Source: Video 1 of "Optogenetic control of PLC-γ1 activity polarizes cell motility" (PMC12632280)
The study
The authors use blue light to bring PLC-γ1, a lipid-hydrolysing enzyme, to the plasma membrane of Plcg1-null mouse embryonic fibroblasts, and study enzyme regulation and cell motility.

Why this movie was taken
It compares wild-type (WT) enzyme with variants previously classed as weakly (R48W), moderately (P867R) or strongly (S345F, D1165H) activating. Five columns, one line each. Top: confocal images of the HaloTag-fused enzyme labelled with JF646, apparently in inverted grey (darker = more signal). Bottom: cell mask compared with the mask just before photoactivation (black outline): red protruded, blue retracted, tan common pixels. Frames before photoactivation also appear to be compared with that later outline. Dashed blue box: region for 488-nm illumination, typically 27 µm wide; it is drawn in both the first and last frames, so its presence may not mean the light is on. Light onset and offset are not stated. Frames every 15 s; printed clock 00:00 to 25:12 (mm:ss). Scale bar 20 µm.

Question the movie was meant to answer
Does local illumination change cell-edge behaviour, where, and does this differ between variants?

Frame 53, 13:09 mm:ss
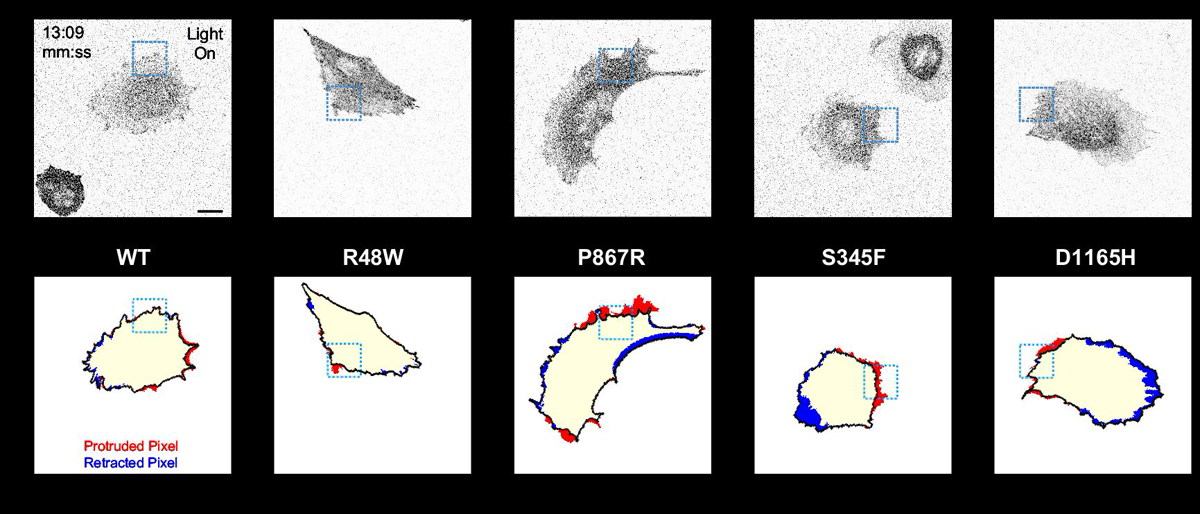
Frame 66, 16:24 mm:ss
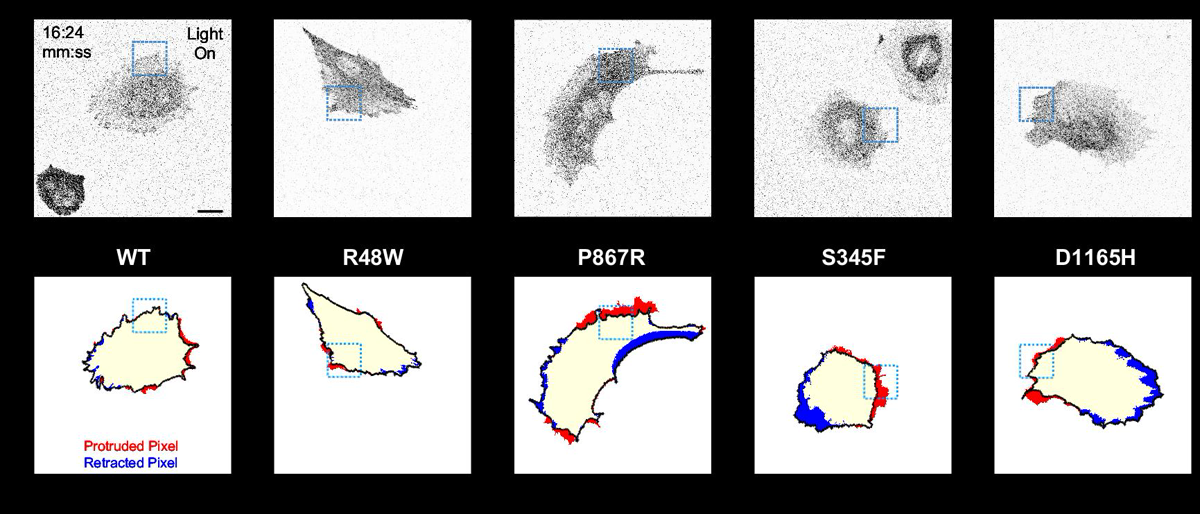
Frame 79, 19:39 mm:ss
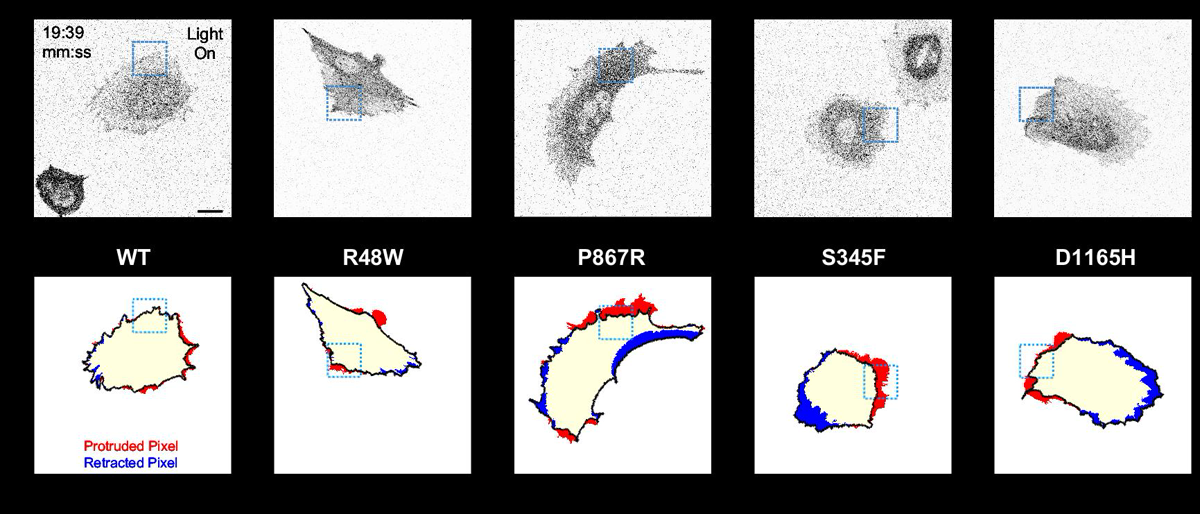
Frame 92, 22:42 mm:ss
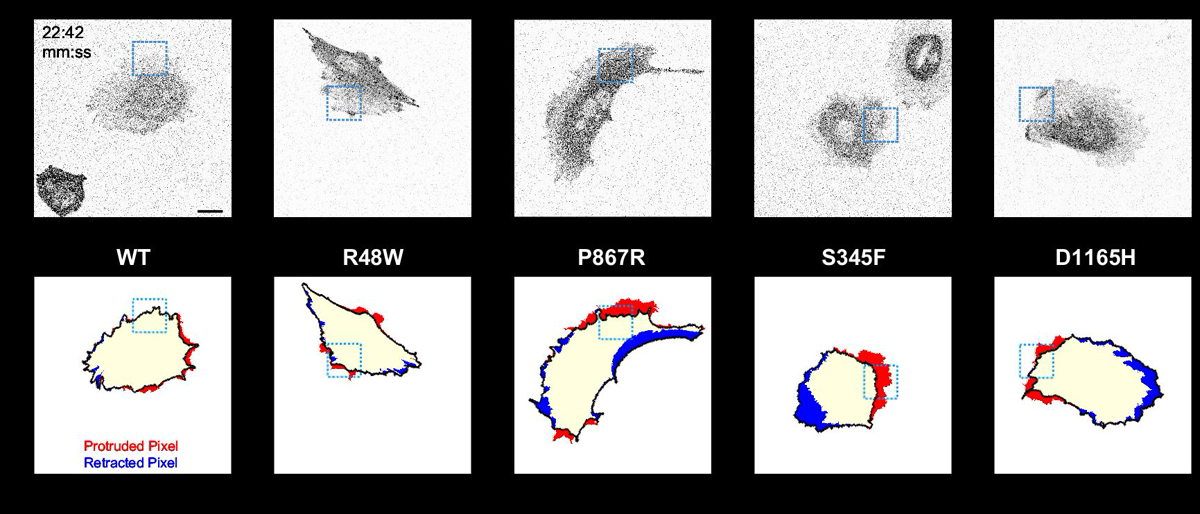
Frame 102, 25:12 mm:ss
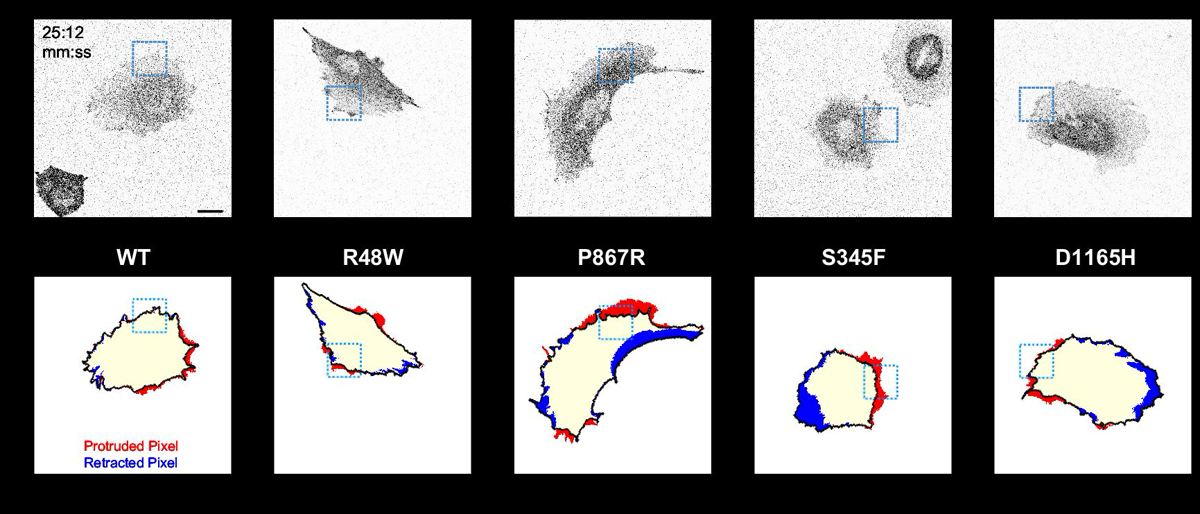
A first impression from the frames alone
Enzyme release may be slower in the variants with disrupted autoinhibition. R48W's boxed signal is back near its starting level within about a minute and WT's smaller gain disappears, whereas D1165H takes about two minutes and P867R's box stays dark. The order matches the mechanism: opening the autoinhibited enzyme exposes surfaces that engage membrane (established), so open variants might hold on after the photoswitch lets go. The same switch should otherwise give the same decay. Thick cell body in P867R and a fold in D1165H are strong alternatives.

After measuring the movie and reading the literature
Overactive enzyme lingers after the light stops
After blue light stops pulling the enzyme to the cell edge, the normal and weakly activated forms fade within about a minute and the overactive forms fade more slowly, which the source paper already plots and links to enzyme activity.

The decisive test, a thickness correction, cannot be run: no movie carries a volume marker. Within that limit the observation holds. Blue light gathers PLC-γ1 at one edge of a fibroblast. After the light stops, R48W loses half its gain in about 24 s. WT, with a small noisy gain, crosses baseline within a minute. D1165H takes about two minutes, and P867R keeps 0.84-0.95 of its gain at 140 s. S345F, left out by the first reader, is slow too, with wide error.

With Supplements 2 and 6 added, and only pixels that are always inside the cell, more than half the gain is left at 60 s in 5 of 5 cells with a lipase-active variant and at most 0.3 in 4 of 4 others. These are single cells on an unknown display scale. Supplements 4 and 5 gave no valid numbers because masks were misaligned, and I withdraw them.

The mechanism is only partly right. The lipase-dead S345F/H335A is strongly hyperphosphorylated, which the authors read as disrupted autoinhibition, yet it leaves at about the WT rate and keeps 0.02 at 140 s in the one cell here. H335A still binds liposomes in vitro. Opening alone is therefore not enough; catalysis appears to be needed. Two facts argue against a simple rule. D1165H has the highest lipase activity but is the fastest of the active variants in this movie. Y783F has much less activity than S345F but a similar rate.

Shape remains open. Active cells also protrude and ruffle, and H335A abolishes protrusion and retention together. In P867R the extra signal is confined to the box and exceeds the neighbouring body, so sliding of the body does not explain it; local thickening might. That cell also falls less than its cohort mean in Fig. S1C, so it is not typical.

The paper already contains the finding. Fig. S1C plots the decay for all five variants and the tag, with 5-26 cells each and the same grouping. Fig. S6 gives rate constants, and the text says lifetimes follow lipase activity, not Tyr783 phosphorylation. The text does not single out P867R or D1165H, but their curves are printed. All seven main figures were viewed; Figs 3-5 plot no decay. What is seen is a slower fall in box signal; that it is membrane-bound enzyme, and why activity holds it there, is inferred. It is real, already plotted, and already tested with the lipase-dead control the first reader asked for.

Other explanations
(1) First reader's mechanism: opening alone exposes membrane-binding surfaces. FOR: D1165H shows broader exchange changes with liposomes (PMC9203054). AGAINST: S345F/H335A has 2.5-3 times the pTyr783 of PDGF-treated WT (Fig. 6C), which the authors read as disrupted autoinhibition, but leaves at about the WT rate (0.02 left at 140 s in 1 of 1 cell), though H335A still binds liposomes in vitro. About 15% as sole cause. (2) Shape: active cells protrude, ruffle and thicken, leaving extra cytosol in the box. FOR: protrusion and retention occur together and H335A removes both; the P867R cell loses only about 5-15% of its gain by 140 s, far less than its cohort mean in S1C. AGAINST: always-inside pixels keep the order; D1165H ruffles but falls; in P867R the extra signal is confined to the box (box 54 to 126, then 124 at +140 s; adjacent ring 78, 92, 96; farther zones nearly flat), so the body moving in does not explain it, though local thickening could. About 20% as main cause. (3) Display, bleaching or focus: the ratio to the unlit cell keeps the order, clipping is negligible. Under 5%.

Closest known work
PMC12632280 (source, opened): nearest; same result in cohorts (S1C), same cells (Fig. 2A), the lipase-dead test (S6). Nothing is left as new except the unexcluded shape caveat. PMC9203054 (opened, passages): D1165H increases exchange and liposome responsiveness, H335A retains liposome binding; in vitro, no release kinetics. PMC7004563 (opened, passages): P867R and D1165H probably destabilise the inactive state, R48W probably stabilises the active form at membranes; no off-rates. PMC9097458 (abstract only): kinetic model of PLC-γ1 autoinhibition.

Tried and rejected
Supplements 4 and 5: mask and image were misaligned (seen), realignment crashed, S345F and BAPTA numbers withdrawn. Supplement 2 second activation: light frames not detected, repair not reached. Supplement 6 WT: 39 px, too few. Supplement 6 S345F always-inside: 40 px, too few; in a check with 32 px its always-inside signal did not rise (fold 0.71), so it supports nothing. Body of the P867R cell sliding into the box: not supported, signal exceeds the neighbouring body. WT background step: printed label, masked. Duplicate frames and clipping: none of consequence. Two general literature searches gave no earlier release-rate comparison.

